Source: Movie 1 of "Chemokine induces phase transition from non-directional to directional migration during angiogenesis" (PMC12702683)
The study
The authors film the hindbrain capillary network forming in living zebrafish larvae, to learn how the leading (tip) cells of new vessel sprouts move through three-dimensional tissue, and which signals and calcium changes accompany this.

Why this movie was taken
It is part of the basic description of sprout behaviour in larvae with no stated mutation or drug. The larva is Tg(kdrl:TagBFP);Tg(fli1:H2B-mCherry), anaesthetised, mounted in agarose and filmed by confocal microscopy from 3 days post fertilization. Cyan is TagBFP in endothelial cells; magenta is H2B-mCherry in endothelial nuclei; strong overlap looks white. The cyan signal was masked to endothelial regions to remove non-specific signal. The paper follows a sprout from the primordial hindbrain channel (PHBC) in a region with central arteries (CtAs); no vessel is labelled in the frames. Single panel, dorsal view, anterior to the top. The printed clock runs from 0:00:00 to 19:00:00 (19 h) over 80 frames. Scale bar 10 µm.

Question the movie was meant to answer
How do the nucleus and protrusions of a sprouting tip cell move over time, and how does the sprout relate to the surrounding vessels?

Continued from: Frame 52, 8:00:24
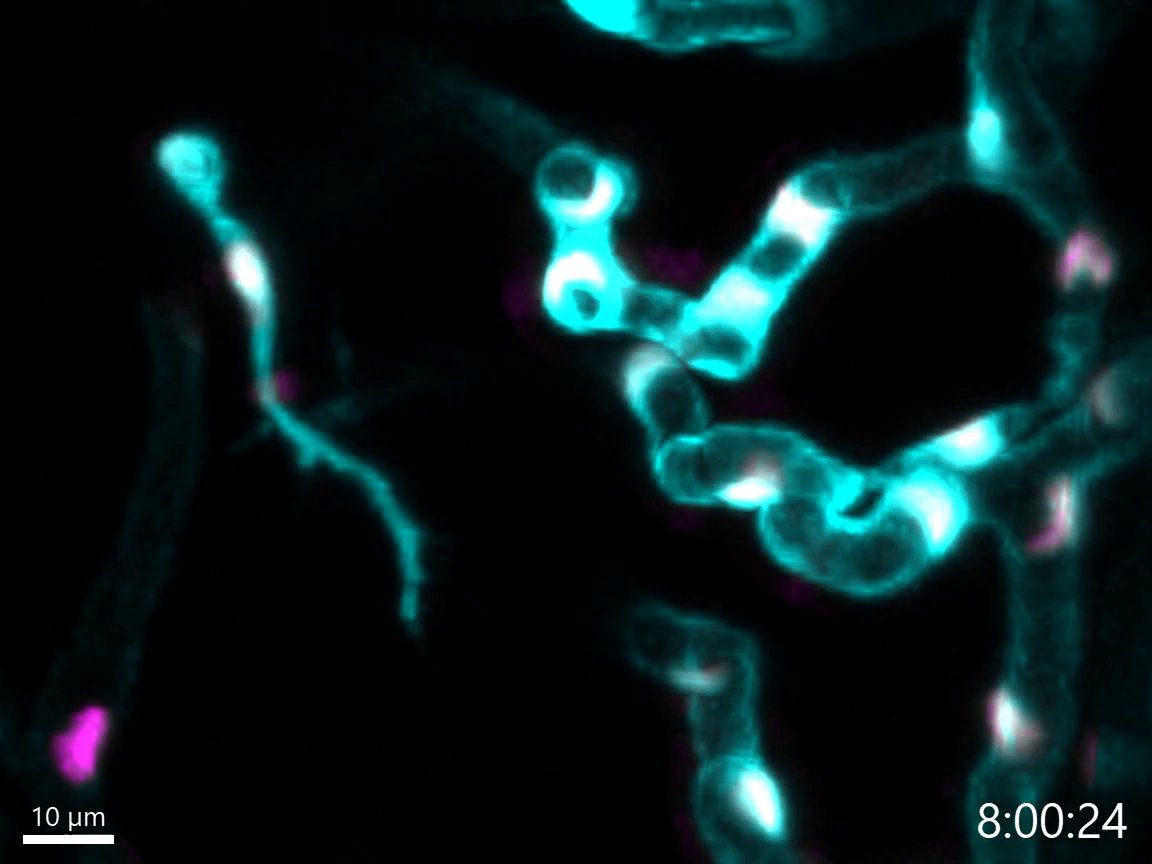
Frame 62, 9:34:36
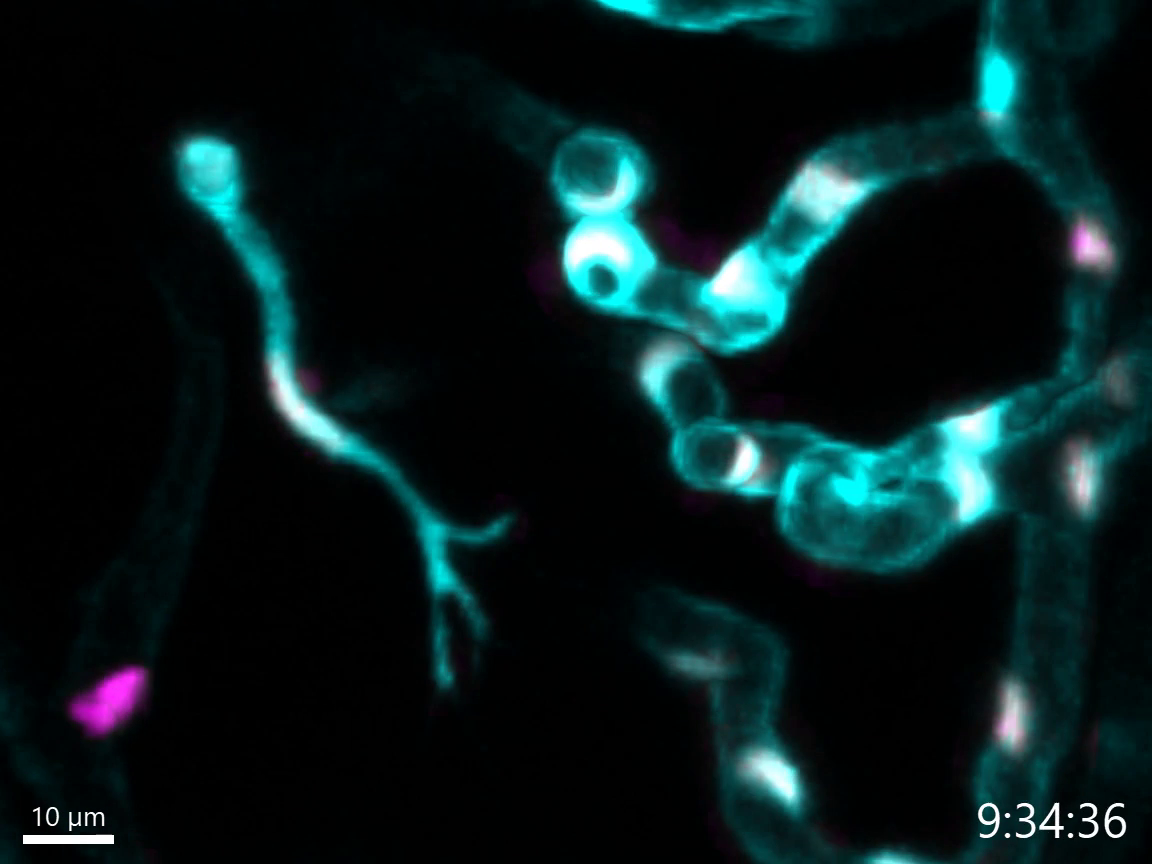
The tip cell's nucleus now catches up with its leading edge, in the largest nuclear advance so far. It moves about 17 µm from the cell's rear, two-thirds of it after 8:47, stretching as it rounds the old bend. The posterior tip gains only about 8 µm, so the gap closes by nearly 10 µm. Behind the nucleus the thin neck becomes a thicker TagBFP-positive cord, while the follower's rounded, dimmer nucleus stays in the swelling at the sprout's rear and does not enter the cord. The two nuclei therefore draw apart by most of the tip nucleus's advance. Probably the process laid down earlier serves as an anchored track for actomyosin- or motor-driven nuclear transport.

The front keeps exploring meanwhile. A side branch emerges by 8:47, reaches roughly 12 µm toward the blunt-ended capillary by 9:15, then shortens and turns anteriorly as a new fork forms on the posterior branch. That capillary becomes a plausible partner again, but no contact is visible.

In the network, the small gap inside the thick loop closes to a slit between TagBFP-rich walls, perhaps as its tubes widen or merge. Nearby, a nucleus becomes a crescent capping a lumen.

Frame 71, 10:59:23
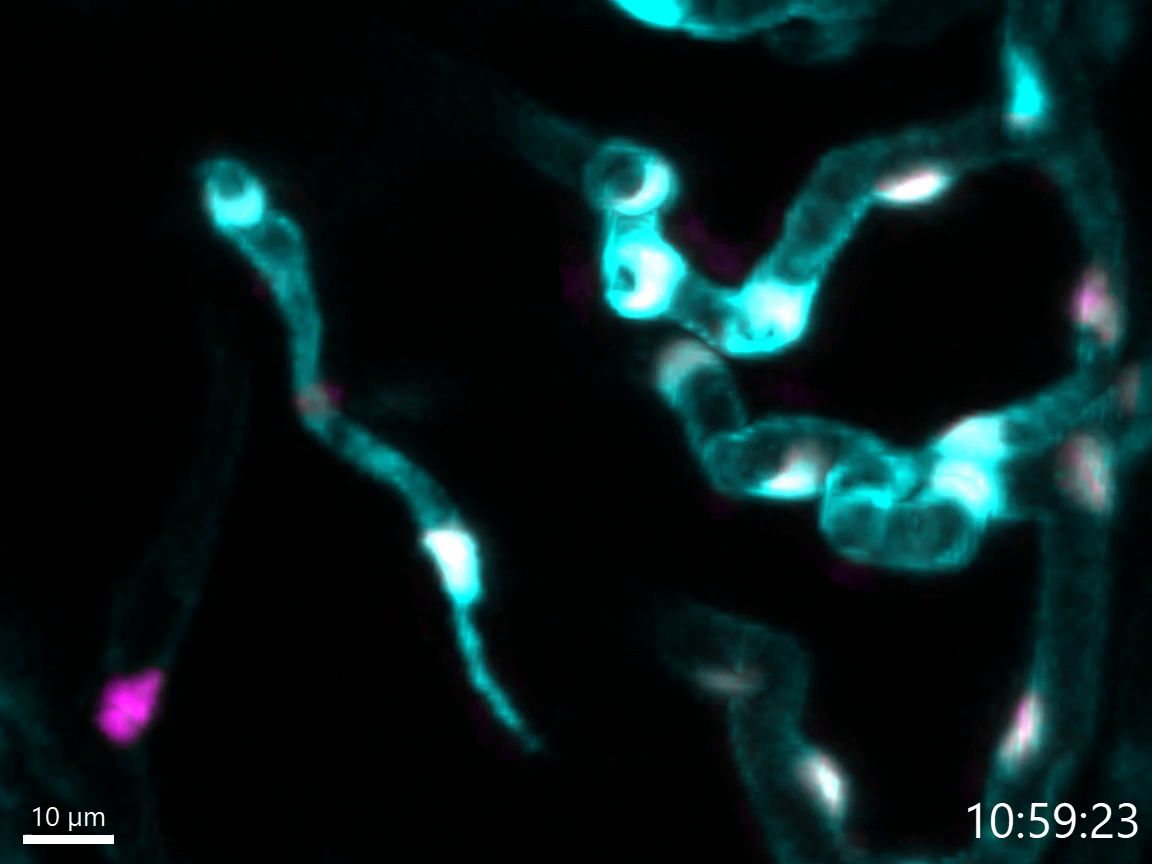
The tip cell now moves its body into the process it built earlier: its nucleus advances about 20 µm from the cell's rear, the largest shift so far and fastest between 10:22 and 10:41. It stays stretched during transit, then compacts. The leading edge gains only about 7 µm, so the gap shrinks from roughly 38 to 25 µm. Probably front adhesions hold while actomyosin or motors carry the nucleus along.

The front meanwhile prunes its forks to one unbranched process, angled past the blunt-ended capillary. That vessel is still about 20 µm away, without visible contact.

Behind the nucleus, the rear cord widens and shows brighter edges around a dimmer core, perhaps an opening lumen. The follower cell's nucleus stays at the sprout's rear and changes from a disc to a crescent by 10:31, as if pressed against the wall of a widening cavity. A separate faint H2B-mCherry spot stays at the old bend, so it is not part of the moving nucleus.

In the network, an anterior-limb nucleus moves about 6 µm toward the far vessel, mostly by 10:03, and flattens against the wall. This leaves a longer, clearer lumen behind it.

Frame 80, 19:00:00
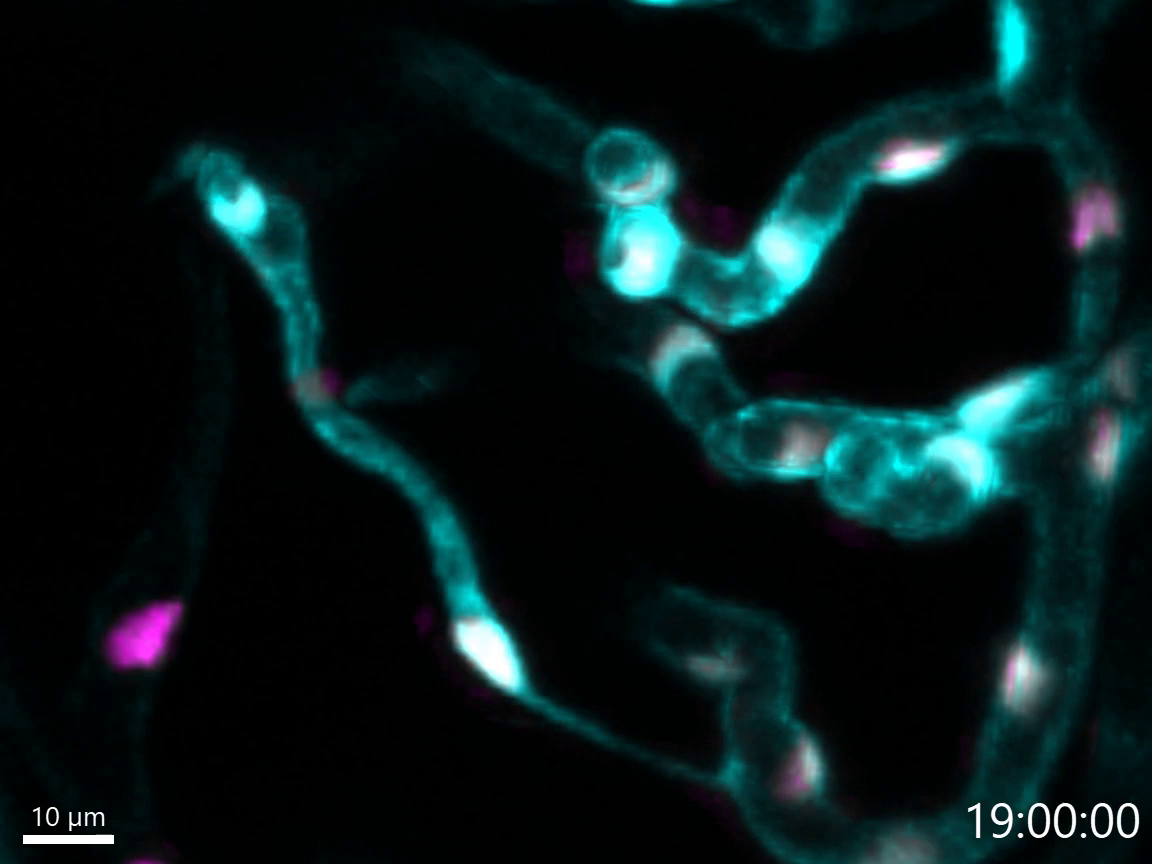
The tip cell finds a partner: its process turns toward the blunt-ended capillary from about 11:09 and meets that vessel's side wall, which peaks slightly toward it. The strand nearly reaches the wall by 12:14 and joins it in the last frame. The clock jumps there to 19:00, but neighbouring nuclei and lumens differ no more than in an ordinary nine-minute step, so either the network stayed unusually still or the label overstates the gap, with contact soon after 12:14. My doubts about this vessel as a target were misplaced. The peaked wall favours true contact, probably through VE-cadherin junctions, which brain-capillary anastomosis depends on in zebrafish (PMC6242933), but no lumen crosses the thin strand.

The leading edge gains about 20 µm and the nucleus about 14 µm. The nucleus moves mostly between 11:27 and 11:55, after the turn begins, then stops while the front finishes its reach. Protrusion thus makes the connection; nuclear transport follows in bursts. Behind it, the TagBFP-rich cord extends, with the follower's crescent nucleus still at its rear, perhaps becoming the next stretch of tube.

In the network, a far-vessel nucleus moves roughly 6 µm anteriorly, while an anterior-limb nucleus shifts about 4 µm toward its neighbour, leaving a clearer lumen behind.

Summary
Brain capillaries grow when a tip cell explores the neural tissue with protrusions, moves its body along the path it has built, and joins another vessel. From 0:00 to 5:20 this tip cell extends a slender process across vessel-poor tissue and repeatedly replaces its leading branch, while its nucleus stays near the rear. Between 5:20 and 6:54 the front shortens in two steps, with a 5 µm nuclear retreat between them, before the process regrows. From about 7:41 the nucleus travels in bursts through the process, fastest at 10:22–10:41, and a second, dimmer nucleus appears at the sprout's rear, probably in a follower cell. The process turns toward the posterior capillary from about 11:09, nears its side wall by 12:14, and appears joined to it in the last frame, labelled 19:00. By then the tip nucleus lies roughly 70 µm along the path from the sprout's visible rear, followed by a thick TagBFP-positive cord and leading a strand about 30 µm long.

Meanwhile, nuclei shift in both directions within established tubes and lumens reshape. Adhesion, actomyosin and microtubule motors are likely drivers, and water inflow also powers tip-cell advance in zebrafish (PMC11841990), but none was imaged.

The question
The movie answers this partly. In this cell, protrusion precedes nuclear movement, and the two are only loosely coupled. Movement falls into an exploratory phase, in which branches switch direction while the nucleus gains almost nothing on the first bend (to about 5:39), and a later phase of sustained nuclear advance, in which the front is pruned to one process by 10:50 and runs to its target. The phases overlap: by 9:34 the nucleus is rounding the old bend while the front is still forked. The sprout crosses a gap between existing vessels and apparently joins a capillary's side wall rather than its blunt end. In the study's companion film, a sprout in a cxcr4a mutant still bears forked projections and has not joined a vessel after 22 hours, so chemokine guidance is a candidate for the directed phase.

The clock jumps from about 12:14 to 19:00, yet the surrounding network changes no more than in one usual nine-minute step, so contact may have come soon after 12:14 and the last label is uncertain. A dorsal view of one sprout cannot confirm junction formation, three-dimensional direction, origin from the PHBC, or what guides the turns.

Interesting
1. A faint H2B-mCherry spot stays beside the first bend from about 1:34 to the end, and a dim TagBFP-positive structure lies next to it from about 7:22. Another cell might anchor or guide the process there, or they might simply overlap in depth. Confidence is low. Depth-resolved imaging with mural and neural reporters, then ablation of that cell, would test this.

2. The front draws back about 5 µm from 5:20, the nucleus then retreats about 5 µm, and the process loses a further 10 µm by 6:54. This order suggests that weakened front adhesion lets rearward tension pull the nucleus back. The movements are clear; their cause is not. Myosin and adhesion reporters, with laser cuts ahead of or behind the nucleus, would test this.

3. A second nucleus enters the rear swelling between 7:41 and 8:00, stays there, and becomes a crescent by 10:31, while the cord ahead of it thickens and looks partly hollow. A follower cell may be extending a lumen behind the departing tip nucleus. Confidence is high for the second nucleus, moderate for the thickening, and low for a continuous lumen. Dye angiography, a junction marker and single-cell labelling would test this.

